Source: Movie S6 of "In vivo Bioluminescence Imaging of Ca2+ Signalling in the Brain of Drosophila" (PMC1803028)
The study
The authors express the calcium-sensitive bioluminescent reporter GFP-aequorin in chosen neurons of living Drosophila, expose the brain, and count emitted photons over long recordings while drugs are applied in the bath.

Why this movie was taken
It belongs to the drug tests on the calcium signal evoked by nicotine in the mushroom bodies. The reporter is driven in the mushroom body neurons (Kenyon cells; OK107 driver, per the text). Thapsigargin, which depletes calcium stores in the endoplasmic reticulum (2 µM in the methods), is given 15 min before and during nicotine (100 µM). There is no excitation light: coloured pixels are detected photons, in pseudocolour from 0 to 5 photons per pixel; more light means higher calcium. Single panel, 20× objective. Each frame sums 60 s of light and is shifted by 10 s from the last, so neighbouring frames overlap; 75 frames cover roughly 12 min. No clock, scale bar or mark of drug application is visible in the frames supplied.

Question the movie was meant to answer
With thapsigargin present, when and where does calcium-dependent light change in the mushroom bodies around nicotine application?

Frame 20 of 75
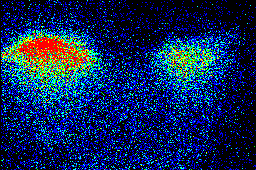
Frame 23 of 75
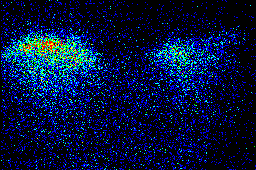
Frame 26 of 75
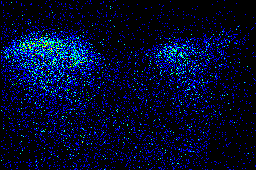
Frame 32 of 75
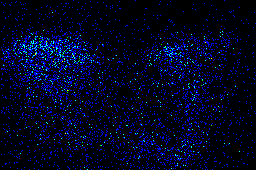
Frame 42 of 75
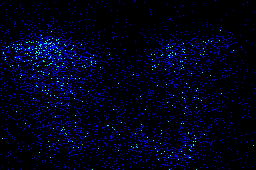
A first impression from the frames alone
A faint second calcium rise in the presumed lobes, with store-depleting drug present and the calyx region still fading. Seen: after falling almost to its starting emission around frames 19-23, the patch gains light. By frames 32-41 it forms a curved band joined to the focus by a narrow column, with a separate smaller cluster on the midline side, while both foci lose light. Scatter from the foci therefore does not explain it, and the reporter there was not exhausted. Known: drug-free flies in this study show a delayed, stronger lobe response to nicotine. Inference: a calcium rise confined to axons survives thapsigargin in reduced form. It could be residual store release, store-operated entry, recurrent or neuromodulatory drive onto the axons, or a delayed drug effect on lobe neurons. Comparison across flies is weak evidence.

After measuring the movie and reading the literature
Weaker delayed lobe response remains under thapsigargin
In the one treated fly filmed, given a drug meant to empty internal calcium stores, the light that reports calcium rose a second time on one side of the brain about five minutes after the nicotine response began, at about a third of the first peak, which fits the partial reduction the authors already plotted.

What cannot be tested comes first. There is one thapsigargin movie, with no second fly, no nicotine-free thapsigargin recording, no anatomical image and no check that stores were empty. What follows is one fly, and one of its two brain sides.

Nicotine normally raises calcium in Kenyon cells at once, then again minutes later in their axon lobes. The paper links the second rise to internal stores because thapsigargin reduces it. The first reader saw a faint second rise despite the drug. It is there.

Decoding the display colours into photons and comparing windows that share none, the right-hand band falls to 216 at frame 27, climbs to 301 and 288, then drops to 153. The midline cluster goes 83, 115, 125, 73. Both calyces fade throughout. Scatter predicts 88-100 photons in the band at frame 37; 306 were seen. A scan of 288 blocks that ignored the reader's choice of place found its strongest rise here; 1 of 1000 no-change simulations did as well.

Several measurements go against the fuller description. The low point is frames 26-28 and stays 1.6 times above starting light. The column does not rise; its upper half falls. The left side shows at most a weak bump, z 2.0. Position is steady within 2 pixels during the event, but less so at frames 21 and 51, and edge widths are noisy, so a small focus change is unlikely rather than excluded.

The likeliest reading is the paper's own delayed response, weakened. Both drug-free movies show lobes lighting late, although S5A rises only modestly because its display saturates. The dunce movie shows no rebound. The delay, about 290 s from first rise, is within the published range but shorter than the 8-min mean. Against it, the event is one-sided, and the paper mentions small spontaneous, sometimes one-sided activity.

The authors already plot the reduction: Fig. 4A gives about 0.34 with thapsigargin and 0.94 without. This fly gives 0.30-0.32, a loose match because scatter inflates the first peak. What is left is small: here the remainder is a rise and not a tail, so "blocks" in the movie legend is too strong for this fly. The nearest other paper opened, PMC4596083, gave no thapsigargin test in the passages found.

Light rising a second time is seen. That nicotine caused it is inferred. Incomplete depletion, store-operated entry and a store-independent source are untested. The finding is real but ordinary.

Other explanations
1. Scattered calyx light (under 3%). Against: calyces, gap and background lost a third to a half while the band gained 42%.

2. Photon noise or choice of region (under 2%). Against: 1 of 1000 no-change simulations matched the blind scan. For: the frame pair was chosen after looking.

3. Movement or refocus (about 7%). For: lobes lie near the lower edge; right-side shifts at frames 21 and 51 and unstable edge widths. Against: shifts of 2 px or less across the event itself, and the rise reverses within about 3 min.

4. Spontaneous activity (about 10%). For: the paper mentions small spontaneous activity in the mushroom bodies, sometimes one-sided, and this rise is one-sided; lobe light is present before nicotine. Against: time and shape fit the delayed response. No nicotine-free thapsigargin movie can settle it.

Within the leading account, not separable here: incomplete depletion; store-operated entry; drive from other neurons. The paper's TTX test left the secondary response unchanged, which weakens spike-dependent drive, but not with thapsigargin present.

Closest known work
PMC1803028 (source, opened): the nearest. Same driver, drugs and response; the partial reduction is plotted. Left over: in 1 fly, 1 of 2 sides, the remainder is a rise rather than a tail.

PMC4596083 (opened by word search): same reporter and driver. In the passages read, nicotine gives a single lobe peak of about 55 s; the search for thapsigargin returned no passage on it.

PMC5087660 (abstract in a check, not opened): thapsigargin-evoked store-operated entry in Drosophila neurons; a lead for mechanism only.

PMC5425253 (abstract in a check, not opened): reciprocal dopamine and Kenyon cell synapses; a lead only.

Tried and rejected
Scatter, repeated frames, saturation and chance were tested and do not explain the rise. Movement is unlikely, not excluded. Claims dropped: column rise (came out as a fall), left-side response (z 2.0 at best), a third late rise (none).

Same kind of measure on known cases: S4 lobes go from 1346 to 9256; S5A lobes only 131 to 168 in display brightness while the calyx falls from 186 to 83, limited by saturation; S7 lobes fall to 3.3 and stay within 3.3-3.4 until KCl. S1 shows no rebound but is short.

